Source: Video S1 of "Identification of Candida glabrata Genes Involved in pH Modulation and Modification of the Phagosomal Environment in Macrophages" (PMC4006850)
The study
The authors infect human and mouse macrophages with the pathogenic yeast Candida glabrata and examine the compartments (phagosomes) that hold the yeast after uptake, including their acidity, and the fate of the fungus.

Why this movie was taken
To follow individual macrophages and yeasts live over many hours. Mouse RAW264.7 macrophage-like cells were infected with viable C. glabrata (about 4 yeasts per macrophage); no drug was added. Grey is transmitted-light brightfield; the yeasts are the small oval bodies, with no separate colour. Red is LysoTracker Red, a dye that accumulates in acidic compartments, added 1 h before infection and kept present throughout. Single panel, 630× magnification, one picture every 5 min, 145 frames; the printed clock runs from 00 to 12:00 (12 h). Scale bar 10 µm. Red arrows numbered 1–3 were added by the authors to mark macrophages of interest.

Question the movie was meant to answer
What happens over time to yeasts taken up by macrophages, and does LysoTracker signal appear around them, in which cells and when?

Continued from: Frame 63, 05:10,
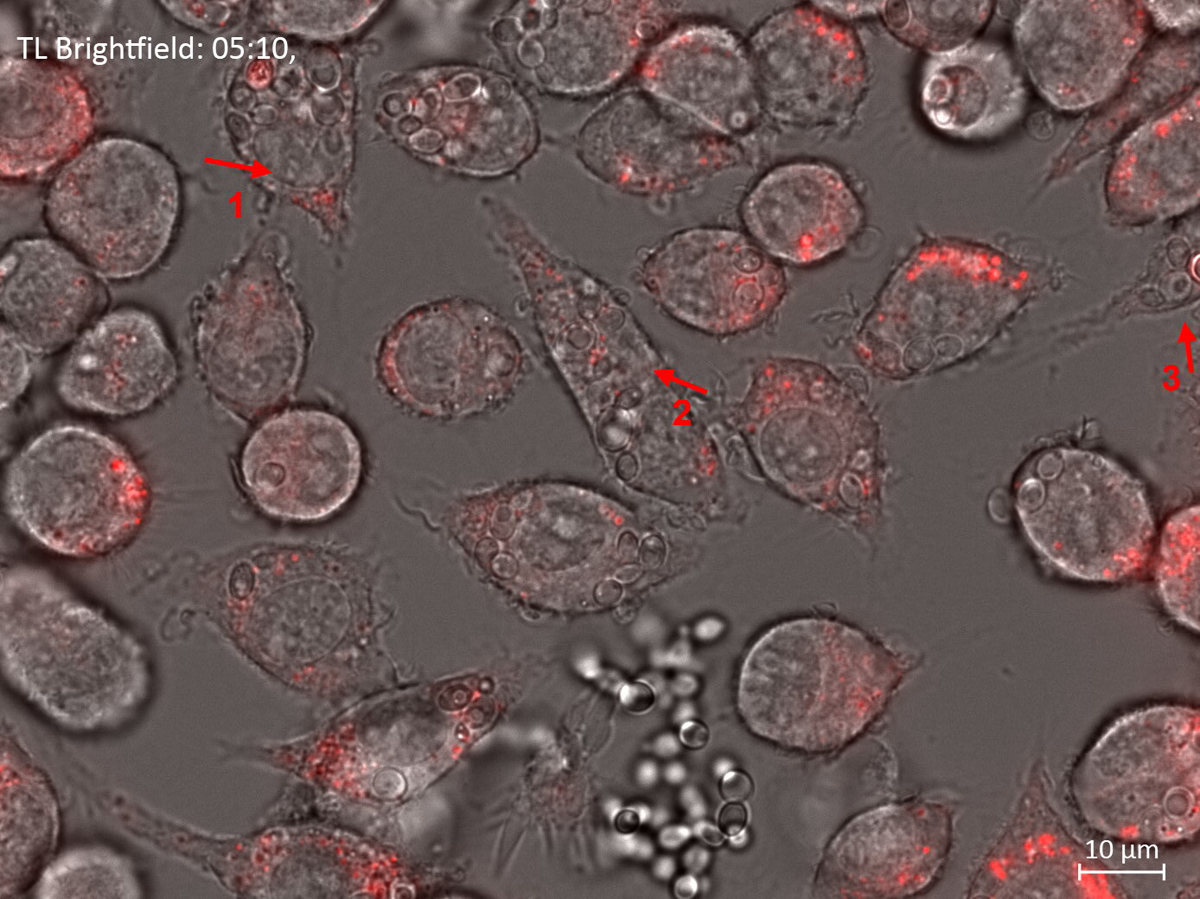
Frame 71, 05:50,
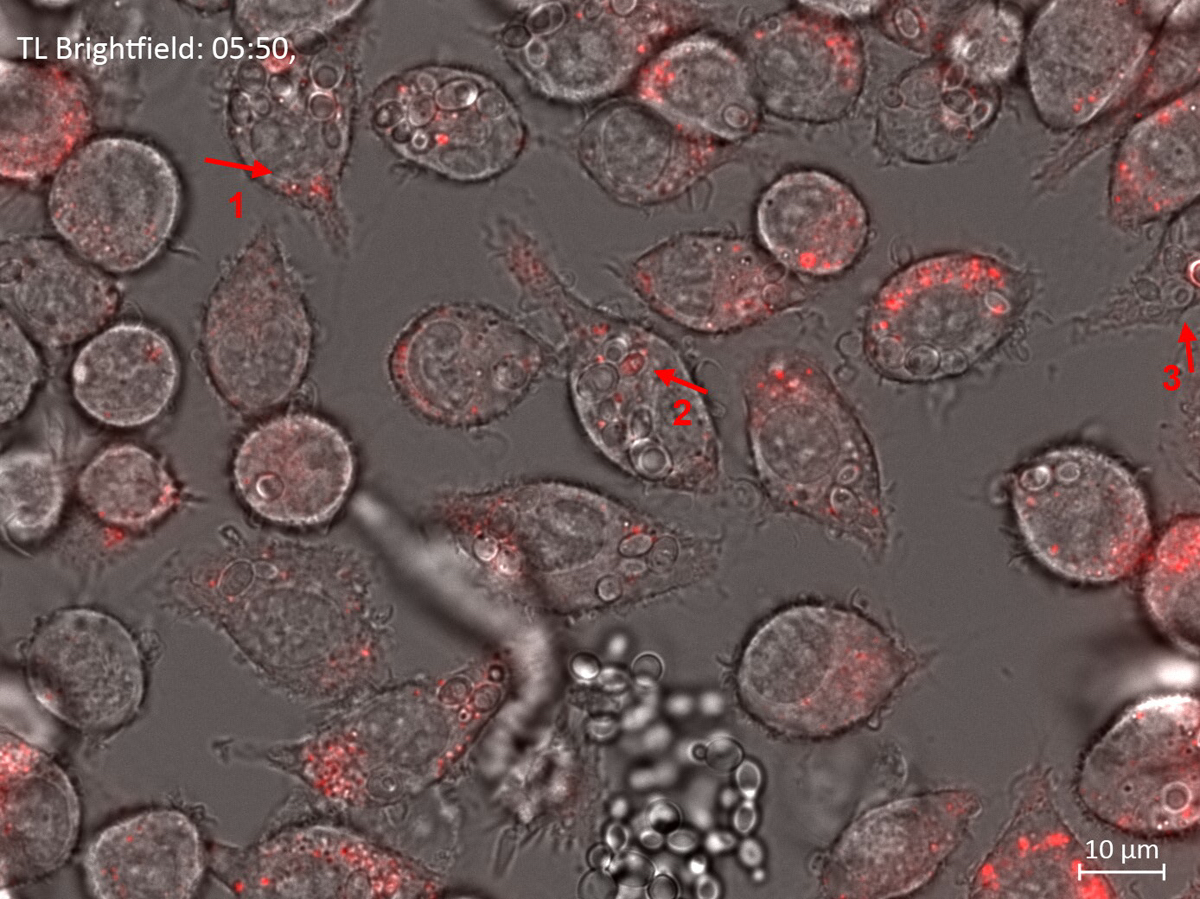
Macrophage 2 stays a single cell, which supports furrow regression: its spindle shape shortens into a compact body with a trailing process, and the yeasts are drawn together. A LysoTracker-positive body now lies among them near arrow 2, possibly an acidifying phagosome or a stained yeast. Most neighbouring yeasts remain dark, so acidification still looks selective, and this one must persist to count.

The suspected mitosis in the LysoTracker-rich macrophage is confirmed: it elongated by 05:45 and was two cells by 05:50. One daughter holds most of the visible lysosomes, so unequal inheritance may explain some of the variation in brightness between cells. The elongated cell below it had cleaved by about 05:25 after vigorous surface blebbing, probably cortical contraction during cytokinesis.

Free yeasts keep budding and enlarge their cluster. A macrophage lying above the focal plane stretches toward it, perhaps crawling or loosely tethered; no uptake is visible.

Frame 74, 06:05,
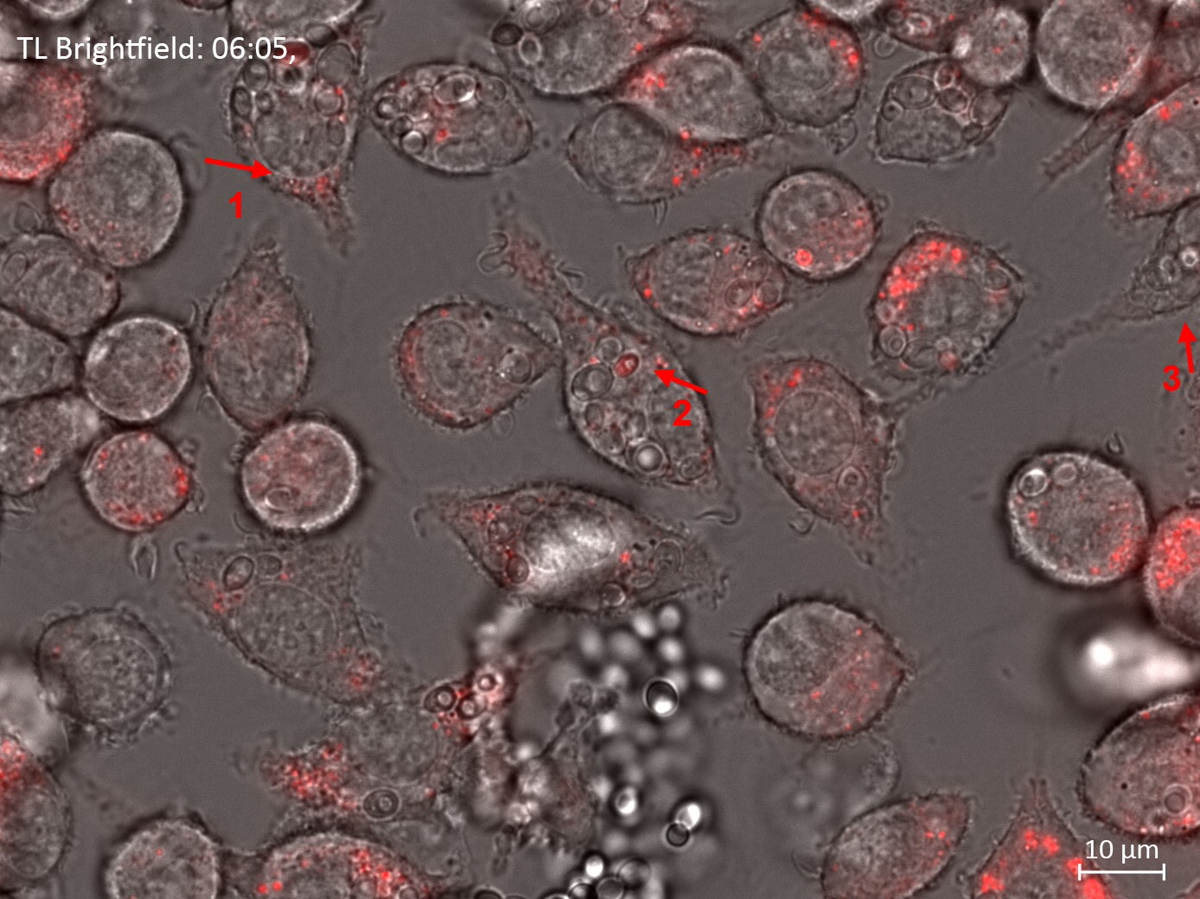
Macrophage 2's LysoTracker-positive body has met the persistence test: it stays stained for 15 minutes beside a larger, dark yeast. With macrophage 1, that makes two cells in which one yeast is dye-filled while most remain unstained, although whether the dye marks a damaged yeast or only an acidic compartment is still open.

The macrophage above the focal plane changes place quickly. Within five minutes it loses its long extension toward a round neighbour, and by 06:00 its blurred bulk lies over the elongated macrophage below macrophage 2, still joined by a strand to an anchored part beside the yeast cluster. Contraction after release of an adhesion, or passive swinging on that tether, would explain this better than my reading that it was stretching toward the yeasts.

Below it, dye borders several yeasts at one end of a LysoTracker-rich macrophage, but clustered lysosomes or cell overlap could explain this. The anchored strand reaches into the shifting yeast cluster without visible uptake. At arrow 3 a sliver of the ring is still visible at the field edge at 06:00 and then slides out of view, so its loss is movement rather than proof of reversal.

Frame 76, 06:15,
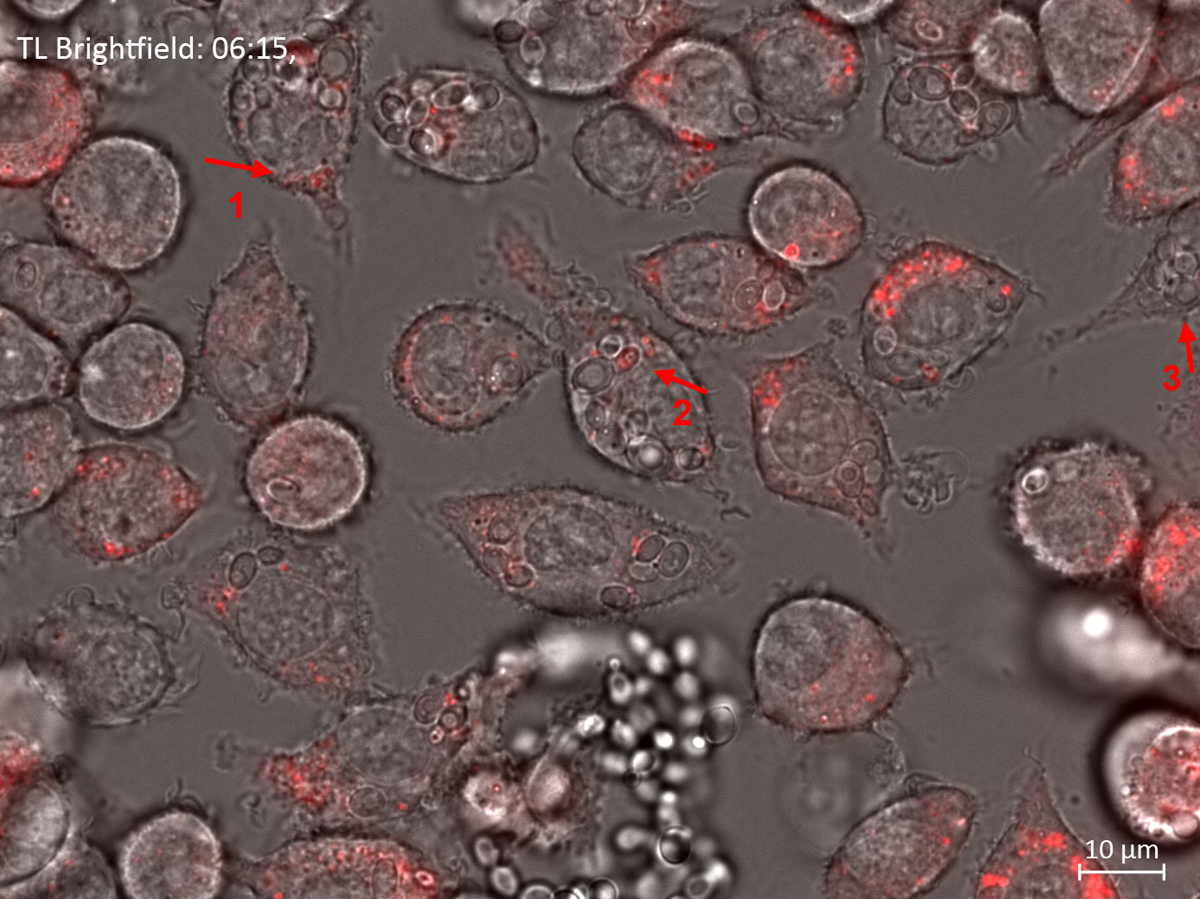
The macrophage above the focal plane is drawn back along its own tether. Its blurred bulk slides off the elongated macrophage between 06:05 and 06:15 and moves toward its anchored part, where two rounded bodies now stand beside the yeast cluster. This movement follows the strand, so it gives little support for attraction to the yeasts. Two bodies joined by a strand, in a cell that rounded up and left retraction fibres earlier, fit an incomplete division, although a single cell with a lobed, partly detached body remains possible. No uptake is clear.

Uncovered, the elongated macrophage shows yeasts packed on both sides of its nucleus. LysoTracker puncta lie against some of them, while most interiors remain dark, again fitting lysosomes nearby without strong phagosome acidification.

Macrophage 2's stained body persists beside unstained yeasts, strengthening the case for selective staining. A large yeast-carrying macrophage at the lower right edge rounds up between 06:10 and 06:15, bringing its dye-filled compartments inward; mitotic entry is likely, but detachment is possible. In contrast, a round cell at the left flattens and respreads.

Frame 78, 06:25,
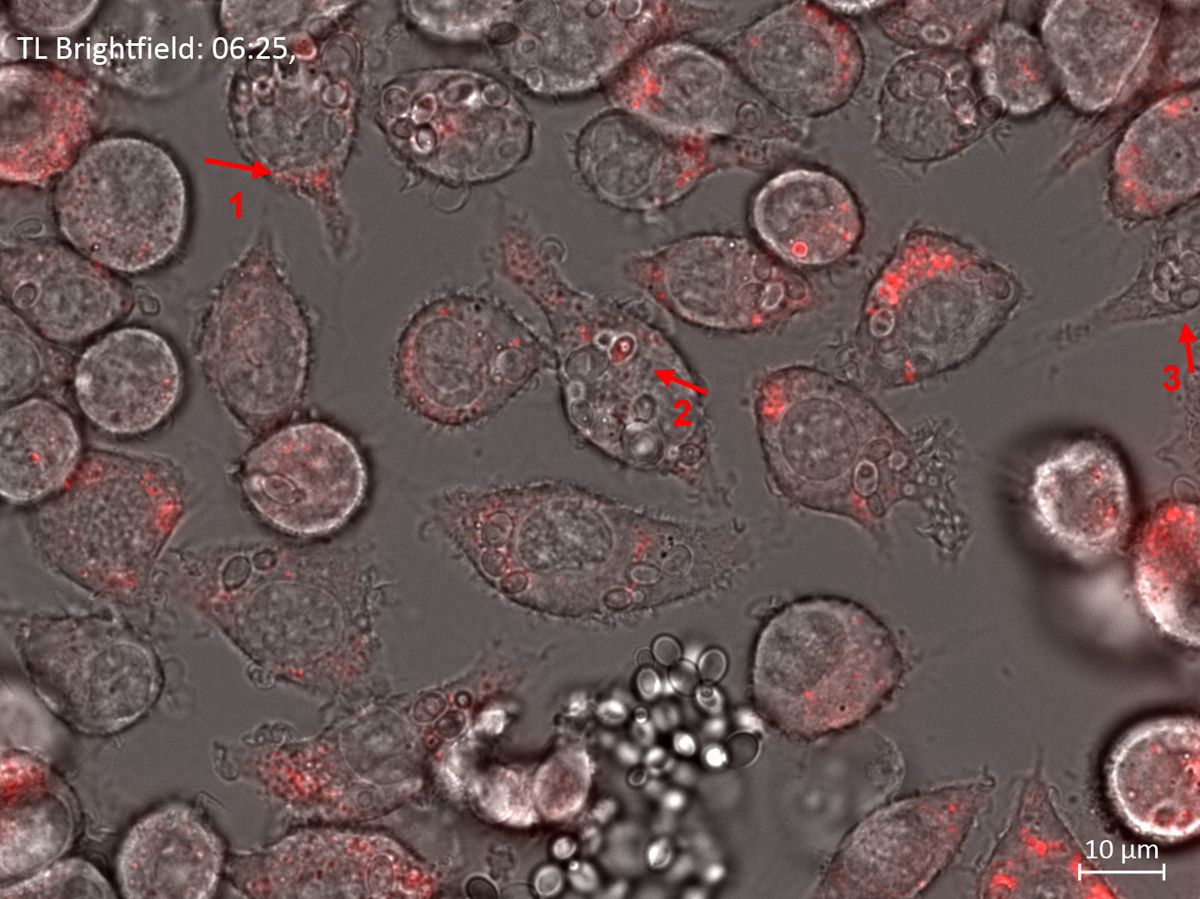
Two macrophages now contract, while the selective staining of yeasts stays unchanged. The ruffled macrophage beside the LysoTracker-rich cell at the field edge shrinks into a compact, refractile body, mostly within the first five minutes, and its dye-filled compartments crowd together. Actomyosin contraction with loss of adhesion probably drives this. Mitotic rounding is possible, but no division is visible; its two yeasts can no longer be made out, perhaps because the cell has risen out of focus. A second, blurred body tethered at the field edge has lain beneath it since about 05:45.

The macrophage beside the yeast cluster reels in its blurred bulk, which joins the two rounded bodies as one crescent next to the pile. The yeasts shift with this movement, but no uptake is clear, so attraction to them remains unproven.

In macrophage 2, LysoTracker now lies clearly inside one oval outline while its neighbours stay dark, arguing against merely docked lysosomes. A damaged yeast in an acidic phagosome fits best. The elongated macrophage nearby extends a broad ruffle from its yeast-bearing end, and a LysoTracker-bearing cell at the left spreads, so infected cultures still contain active macrophages.

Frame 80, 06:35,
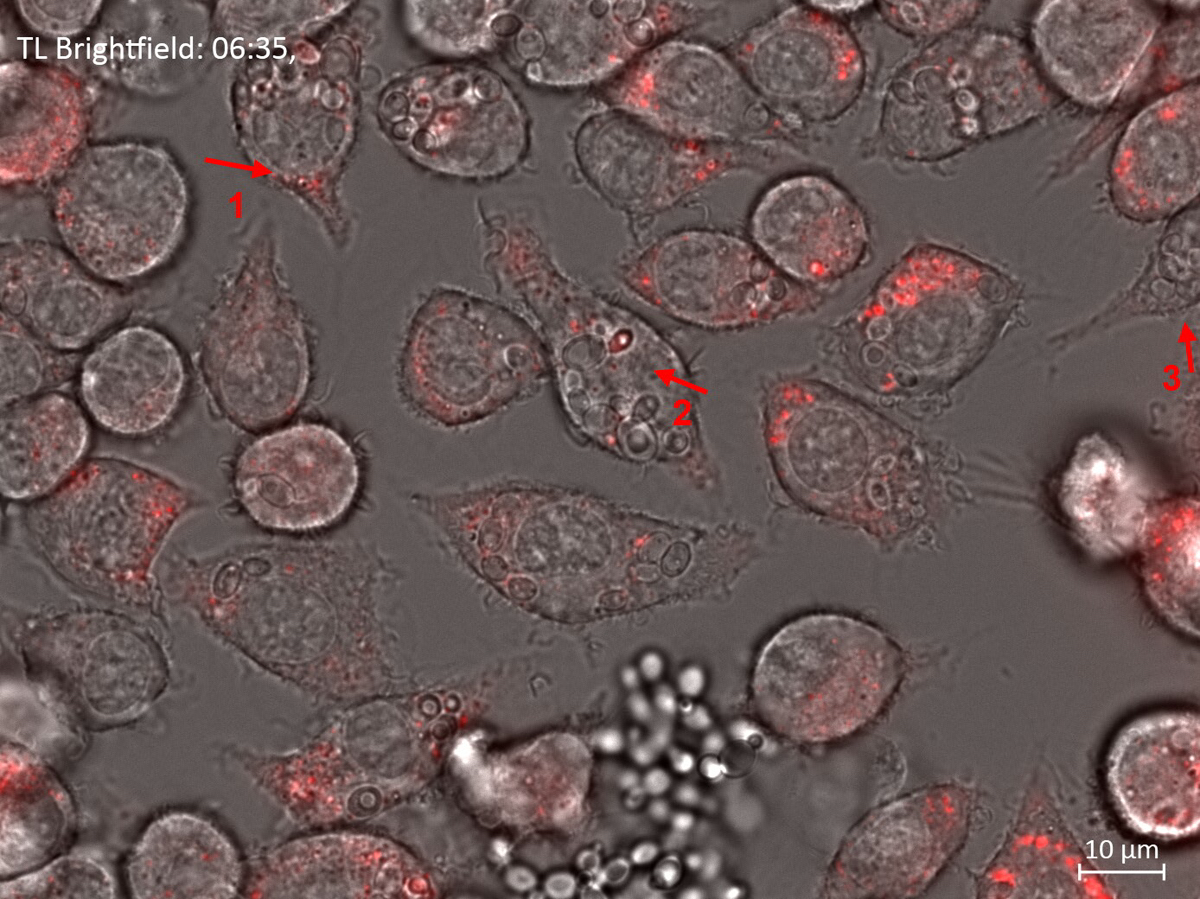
A second yeast-laden macrophage has failed to stay divided. Near the upper edge, a cell carrying several yeasts cleaved at about 05:15, and its halves stayed in contact with a string of yeasts lying across the junction. By 06:35 no boundary remains between them and the yeasts sit in the middle of one broad cell. As in macrophage 2, furrow regression is likely, and yeasts caught at the division plane are a plausible obstacle; fusion or close overlap is less likely because these are sister cells.

The contracted macrophage at the field edge continues to change shape without dividing. Its smooth, round outline becomes irregular and lumpy by 06:35, while retraction fibres still anchor it toward its former footprint. Mitosis now looks less likely, but death cannot be inferred.

Its neighbour's knotted protrusions flatten into a sheet by 06:30 and are then partly drawn back, probably by fast actin turnover. In the LysoTracker-rich cell above, two yeasts lie next to abundant acidic compartments yet stay dark inside, again indicating that proximity to lysosomes is not enough for strong acidification. Macrophage 2 retains its single stained body. The macrophage by the external cluster closes its crescent into a compact body, still without visible uptake.

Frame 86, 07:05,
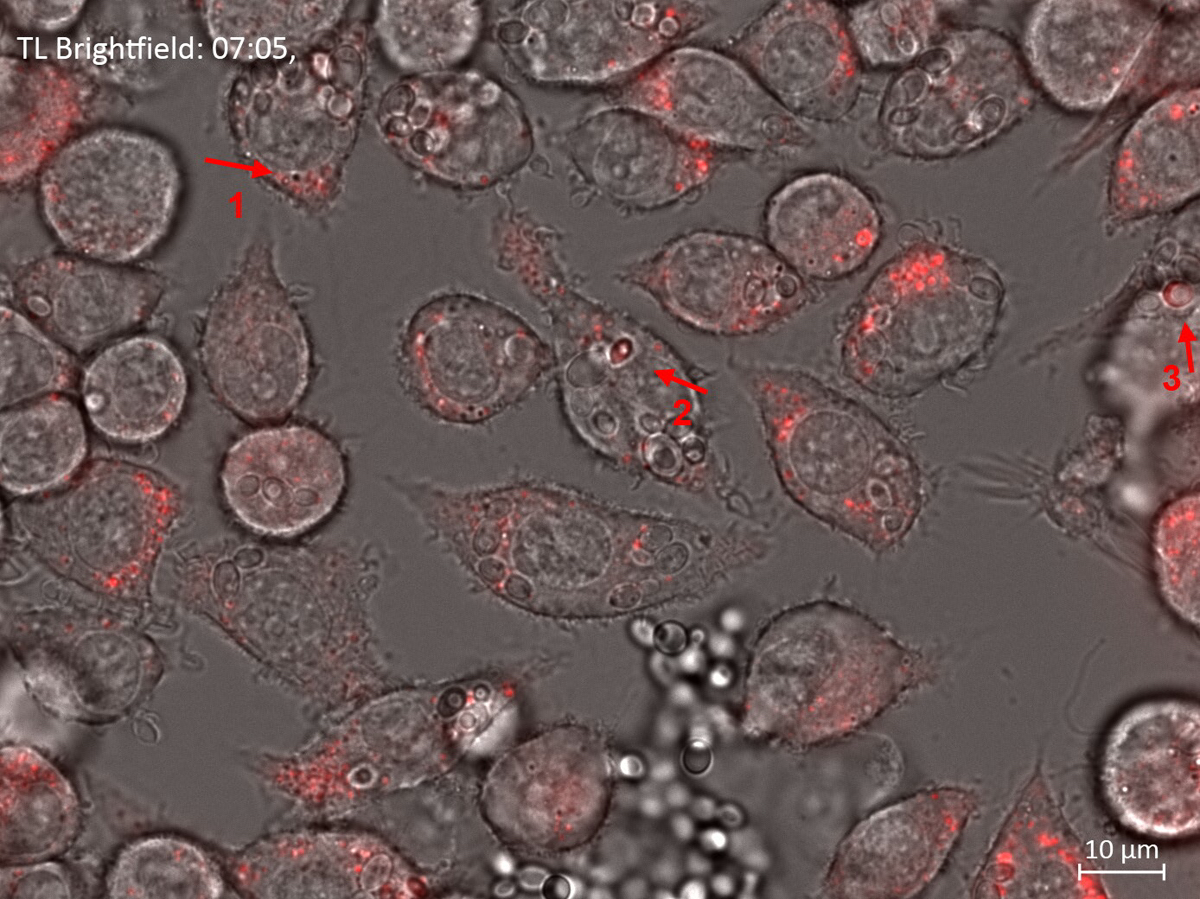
Macrophage 3 now probably acidifies a second phagosome. An oval yeast near the field edge is unstained from 06:10 to 06:30, while a sliver of the earlier ringed yeast is still glimpsed beyond it at 06:20. A faint rim appears at that position by 06:40, strengthens to a complete LysoTracker ring by 06:55 and persists, while adjacent yeasts stay dark. The ring follows the yeast's edge, as expected for dye in the thin space between phagosome membrane and cell wall, unlike macrophage 2's filled body. A build-up within about 15 minutes fits proton pumping or lysosome fusion; return of the first ring is less likely.

In macrophage 1 the dye-filled yeast has shrunk from about 5 by 4 µm at 04:40 to about 3.5 by 3 µm, turned refractile and lost roughly half its stain, fitting breakdown of a dead yeast.

Beneath macrophage 3, a blurred bulk rises above the focal plane by 06:45, stretches over it by 07:00 and trails a narrow strand. A small LysoTracker-bearing part remains anchored by retraction fibres. Incomplete detachment is likely, but the second tethered body seen earlier makes the bulk's origin uncertain. The macrophage by the external cluster becomes one smooth ball.

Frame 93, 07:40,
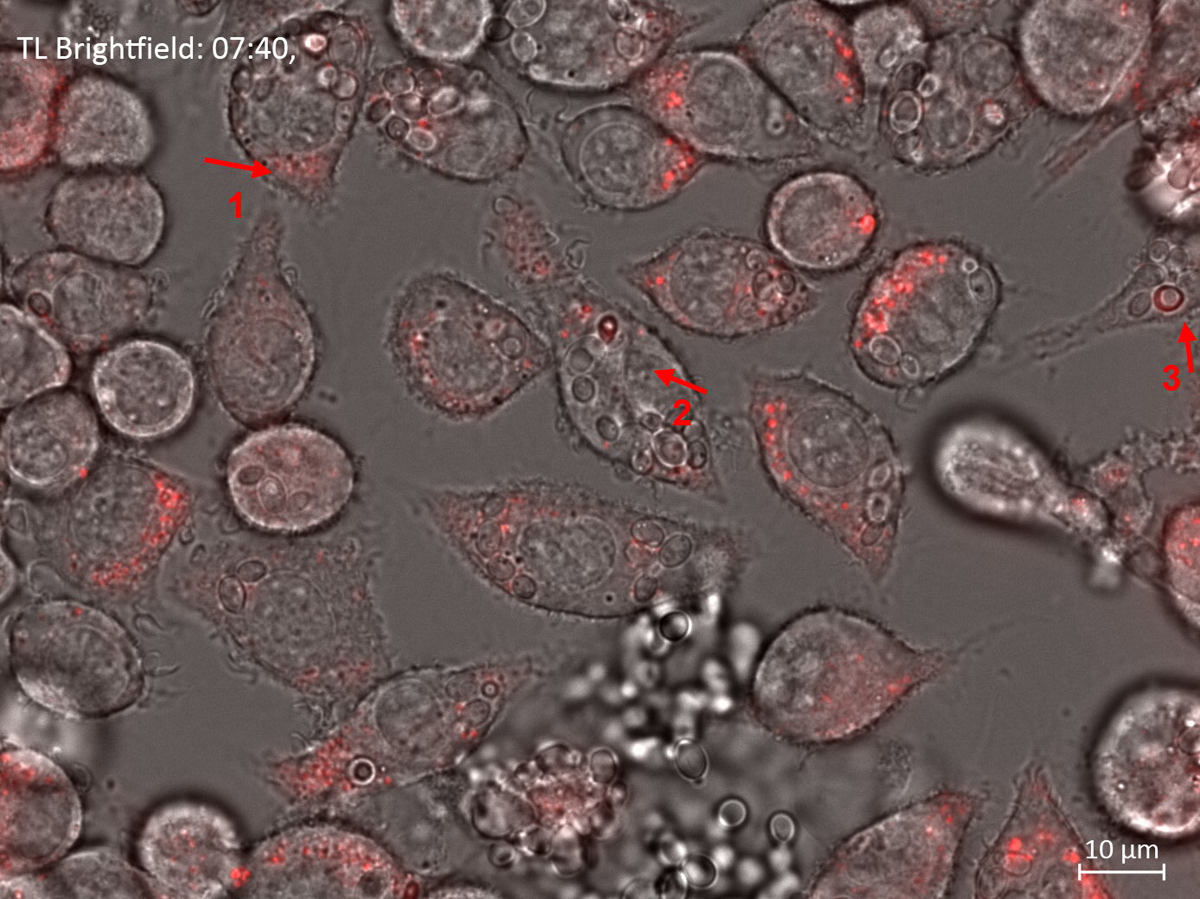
Two macrophages now bleb violently, the first here to pass from an intact surface to probable death in view. A LysoTracker-rich cell above macrophage 3 is smooth at 07:15, blebs by 07:20 and is lumpy throughout from 07:25. The one beside the external yeast cluster stays round and smooth until 07:30, then covers itself in blebs by 07:35 and is a knobbly, shrunken mass by 07:40, its LysoTracker signal central. Blebbing driven by cortical contraction fits apoptosis, though it also accompanied an earlier division; later respreading or fragmentation will tell. A rounded macrophage near the left edge, by contrast, elongates and divides into two by 07:30.

The rejoined macrophage near the upper edge now shows two round nuclei in one cytoplasm, which supports furrow regression after nuclear division rather than overlap of two cells.

The partly detached macrophage swings around its narrow tether, downward and then back up within minutes. That looks more like a loosely held body moved by the medium than crawling, so I overstated its motility earlier.

Once uncovered, macrophage 3 is thinly spread and keeps its complete LysoTracker ring around one yeast while others stay dark. Macrophage 2's stained body persists among unstained yeasts.

